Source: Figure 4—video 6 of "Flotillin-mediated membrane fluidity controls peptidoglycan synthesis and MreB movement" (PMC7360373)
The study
The authors delete the two flotillin genes (floA and floT) of the rod-shaped bacterium Bacillus subtilis and examine the membrane, cell wall synthesis and the actin-like protein MreB, in rich (LB) or minimal medium, with or without the membrane fluidiser benzyl alcohol.

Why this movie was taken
It is one of six movies comparing MreB in cells with and without flotillins under three growth conditions. This one shows the double flotillin mutant (ΔfloAT, strain 4076) growing exponentially in LB with 0.1% benzyl alcohol at 37 °C. The greyscale signal is a red fluorescent mRFPruby-MreB fusion, made from a xylose-inducible promoter in cells lacking their own mreB. Imaging is TIRF, which lights only a thin layer next to the glass. Single panel, 1 image per second over 30 s under continuous illumination; the caption also gives a 2 s exposure, which does not fit that rate. Playback is stated as 15 fps. No scale bar or clock in the frames shown.

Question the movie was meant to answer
How does the MreB signal behave over time in flotillin-less cells treated with benzyl alcohol, and do patches change position?

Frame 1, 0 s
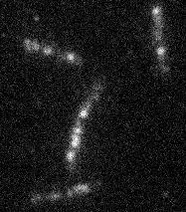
MreB, an actin-like protein, assembles here into patches on the inner face of the membrane in four rod-shaped *B. subtilis* cells or short chains; septa cannot be seen with this label. In growing *B. subtilis*, MreB binds the membrane directly as short filaments and works with the elongation machinery that inserts peptidoglycan into the side wall. Other work shows that wall synthesis itself drives these filaments around the cell circumference, at tens of nanometres per second, so a moving patch reports active synthesis. Only about a third of patches in growing cells move this way; the rest diffuse or stay confined (PMC5467245).

Flotillins are membrane scaffold proteins, and the caption says these cells lack both. The same images are, however, also supplied as the companion movie of flotillin-carrying cells in benzyl alcohol, so their genotype is uncertain. Benzyl alcohol, given in both captions, loosens lipid packing. Any patch that travels should cross the short axis of the rod and leave the thin layer lit by TIRF within seconds to tens of seconds.

At this moment MreB is assembled and unevenly distributed. The central cell carries about four bright patches along roughly its lower two-thirds, while the neighbours have fewer or more diffuse ones. The weaker signal between patches is probably unassembled MreB or unresolved filaments, and the fading ends may simply curve or tilt away from the glass. One frame cannot tell whether patches move.

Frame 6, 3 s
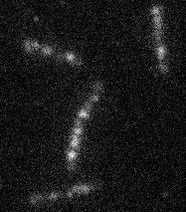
MreB stays assembled over these three seconds, and most patches hold their places along the rods. In the central cell, the patch nearest the lower end shifts steadily by a small fraction of the cell width, mainly across the short axis, while the patch near mid-cell barely moves. The whole cell has therefore not drifted, and the direction fits an MreB filament carried around the circumference by wall synthesis. The step is close to the resolution limit, so later frames must confirm it.

The third patch down in that cell fades progressively, as does the patch at the upper end of the right-hand cell. Their MreB may be moving around the curve out of the TIRF layer or disassembling, but signal falls in other patches too, so bleaching under continuous illumination probably contributes. A faint spot near the central cell's upper end is clearer now, but could be flicker. Three seconds is too short to call the other patches immobile.

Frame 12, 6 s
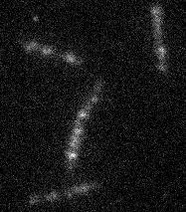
MreB remains assembled in all four cells, but its patches now lose contrast unevenly. In the central cell, the third patch down, already fading, spreads into a diffuse stretch of signal, while the patch nearest the lower end stays compact and bright. Bleaching alone should dim both similarly, so the third patch's filaments are probably also disassembling, dispersing or moving around the curve, out of the TIRF layer. The inner patch of the upper-left cell likewise becomes dimmer and broader.

The central cell's lowest patch creeps only slightly farther in its earlier direction across the cell, weak support for wall synthesis carrying it around the circumference. The mid-cell patch may edge the opposite way; MreB filaments are known to travel in both directions, but this displacement is within the noise. No patch has crossed the cell width by 6 s, so clear directional transport is not yet established, and most positions are still recognisable.

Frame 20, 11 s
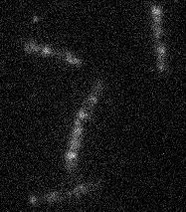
MreB is being redistributed locally in these cells, with some sites gaining assembled protein while others lose it. A patch at the upper end of the right-hand cell and another at one end of the lowest cell become more compact and brighter than their surroundings, even as overall signal drops. Bleaching cannot sharpen a patch, so filaments there are probably assembling, gathering, or moving around the curve into the TIRF layer. The right-hand cell's upper patch had been fading, so that earlier loss was not permanent.

In the central cell, the former third patch remains a diffuse stretch, and the mid-cell patch dims in place. The lowest patch broadens, its peak shifting by only about a tenth of the cell width, which weakens the case for steady circumferential transport. The faint upper spot persists, so it was not just flicker. Several patches have kept their positions for 11 s: their MreB may be slow or paused, or each may blur together filaments moving in opposite directions.

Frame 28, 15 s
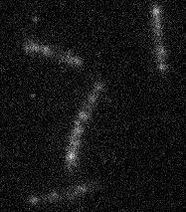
MreB continues to redistribute between sites, by local gain and loss rather than by any patch visibly travelling. In the central cell, signal builds near the upper end while the faint upper spot stays but becomes slightly less distinct. The two sites coexist and lie more than a cell width apart along the rod, so this is probably turnover or separate filaments entering and leaving the TIRF layer, not one filament moving lengthwise. The right-hand cell shows a similar shift: its lower-end patch becomes clearer as the one above it dims.

In the upper-left cell, the bright inner patch breaks up: its core keeps dimming while signal rises by roughly a fifth just beyond it, toward the nearby end. Bleaching cannot add signal, so filaments there have probably spread, moved or newly appeared.

The central cell's mid-cell and lowest patches stay almost in place. At typical speeds, a single filament driven continuously by wall synthesis should have crossed much of the visible width within 15 s. These patches are therefore probably slow or paused, or contain several unresolved filaments; the early sideways creep has not become sustained transport.

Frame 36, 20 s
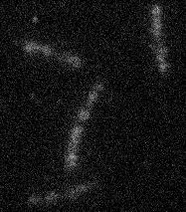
MreB leaves the stretch just below the central cell's mid-cell patch: signal there roughly halves between about 16 and 18 s, opening a gap that remains at 20 s. The whole cell dims far less over that time, so bleaching cannot explain it. Two or three seconds is also too fast for a septum to form; filaments there probably disassembled or left the TIRF layer. The mid-cell patch itself holds its place but broadens, its light spreading more than fading, as expected if several filaments there separate or turn over.

Elsewhere MreB keeps shifting between local sites, and no patch travels clearly across a cell. The central cell's upper spot sharpens a little again, while the signal nearer the pole remains, which supports turnover or separate filaments over one filament moving lengthwise. The right-hand cell likewise gains signal below its upper-end patch, and the lowest cell's end patch turns diffuse.

The central cell's lowest patch, long the most compact, dims and broadens, its peak shifting by no more than about a fifth of the cell width, while signal begins to rise beside it toward the pole. Its filaments may be separating, moving or partly disassembling; so small a shift cannot show transport.

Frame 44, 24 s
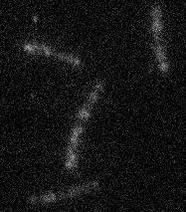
MreB continues to be lost and gained at separate sites, while the central cell's mid-cell patch still holds its place after 24 s. The spot that had built near that cell's upper end flattens within about two seconds into a faint continuous stretch, so that assembly lasted only seconds. Its filaments probably disassembled, dispersed or left the TIRF layer.

In the central cell's lowest patch, signal extends toward the nearby pole while the earlier peak weakens. This change runs mainly along the rod, not around it, so it fits recruitment or appearance of neighbouring filaments better than circumferential transport. Elsewhere, the upper-left cell's outer-end patch becomes more compact, and the lowest cell gains signal just inward of its faded end patch. The right-hand cell's upper-end patch dims again. Bleaching cannot explain these gains, but with such weak signal, turnover cannot be separated from unresolved filaments moving in and out of view.

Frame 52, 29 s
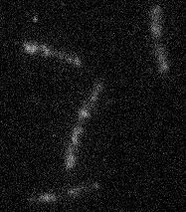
MreB gathers again at several sites while it thins between them. The central cell's mid-cell patch, broad a few seconds ago, tightens and brightens in place, its core signal rising by about a quarter, and the gap below it persists. Lower in the same cell, a compact patch re-forms within the stretch that had been diffuse. Since bleaching only removes signal, filaments have probably assembled, clustered or entered the TIRF layer at both sites.

The strongest gain is in the lowest cell, where the patch just inward of its faded end patch grows into that cell's brightest; farther along, a gap and a weak separate patch remain. In the upper-left cell, the outer-end patch also becomes broader and brighter and separates from its inner neighbour by about 27 s. The right-hand cell's signal concentrates lower in its upper half.

The central mid-cell site has lasted throughout, but its dimming, broadening and re-brightening mean it need not be the same filaments. Slow or paused filaments, replacement in place and overlapping filaments could all keep the site occupied. In this movie, patches mainly change in intensity and shape, and nothing here separates an effect of flotillins from one of benzyl alcohol.

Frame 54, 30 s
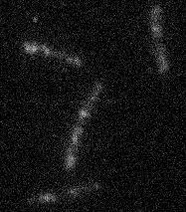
MreB did not visibly reorganise in this last second. The central cell's mid-cell patch and the upper-left cell's broadened outer-end patch stay assembled where they were, as does the weak separate patch in the lowest cell. The right-hand cell's signal tightens slightly in its upper half and evens out toward its lower end, but neither change exceeds the flicker between neighbouring frames. Even a filament driven by wall synthesis at tens of nanometres per second would move less than the resolution limit in one second, so stillness over this step says nothing about transport.

Neighbouring images share part of their noise, so persistence over one second is no proof of a real patch; the newer patches are credible because they built up over several seconds. Over the full 30 s, these cells keep MreB in patches that gain, lose and spread signal, and none clearly crosses a cell. Slow or paused filaments, local turnover and unresolved overlapping movement all remain possible.

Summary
MreB assembles into short filaments on the inner face of the membrane, where it works with the machinery that builds the side wall. In other work, wall synthesis drives about a third of the patches around the rod, at roughly 55 nm/s in rich medium, while the rest diffuse or stay confined (PMC5467245). Here, four cells or short chains in benzyl alcohol begin with compact, unevenly spaced MreB patches (0 s). By 6 s several have spread or dimmed; in the central cell the third patch dissolves while its lowest stays compact, a difference bleaching alone should not produce. From 11 to 15 s, the right-hand cell's upper end and the lowest cell's end carry compact patches; by 24 s both are diffuse. Between about 16 and 18 s MreB leaves the stretch below the central mid-cell patch, and the gap stays. That patch keeps its site but broadens by 20–24 s, then tightens and brightens by 30 s. Late gains also build the lowest cell's brightest patch and the upper-left cell's outer-end patch. MreB therefore redistributes between sites over seconds while total signal falls, probably largely through bleaching. Turnover, movement into and out of the TIRF layer, and unresolved overlapping filaments all remain possible.

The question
Partly answered for the cells shown, not for the genotype. The supplied movie captioned as flotillin-carrying cells in benzyl alcohol contains exactly the same images, so at least one of the two captions is attached to the wrong footage; this pair cannot show what flotillin loss does. In these cells MreB patches change mainly in brightness, compactness and extent, and none clearly crosses a cell; sideways shifts reach at most about a quarter of the visible width. The central cell's lowest patch shifts slightly across the rod by 6 s, returns near its start by 15 s, and its signal sits nearer the pole at 24–30 s. This does not prove immobility. In the untreated flotillin-carrying movie, captioned 93 nm/s, most patches also look stationary and a clear crossing is rare and slow. Neighbouring images share noise over about three images, so any fast, faint filament would probably be smeared out of sight. There are only 28 distinct images and no scale, so speeds cannot be checked.

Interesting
1. The central mid-cell site stays occupied for 30 s, yet its patch dims, broadens and re-brightens, and a gap opens beside it in two or three seconds. This suggests replacement or regrouping at a favoured site more than one paused filament. The gap opens too fast for septum growth, though an existing septum cannot be excluded. Persistence and re-brightening are fairly certain, the cause is not. FRAP would show whether MreB there is replaced; FtsZ and a membrane dye would locate any septum.

2. The right-hand cell's upper-end patch is compact at 0 s, broader at 6 s, compact again at 11–15 s and diffuse by 24 s. This could be a favoured assembly site, or chance passage of filaments. Recurrence is moderately certain, its cause not. Mapping recurrence in many cells against shuffled positions would test it.

3. Signal gains near visible ends occur in several cells: the upper-left inner end (11–15 s), the right-hand lower end (11–24 s), the central lower end (18–25 s) and the upper-left outer end (20–30 s). MreB is usually sparse at poles, so this might reflect altered exclusion, but tilt or subpolar side wall could explain it. Confidence is low. Imaging pole markers and MreB in three dimensions, with and without benzyl alcohol, would help.

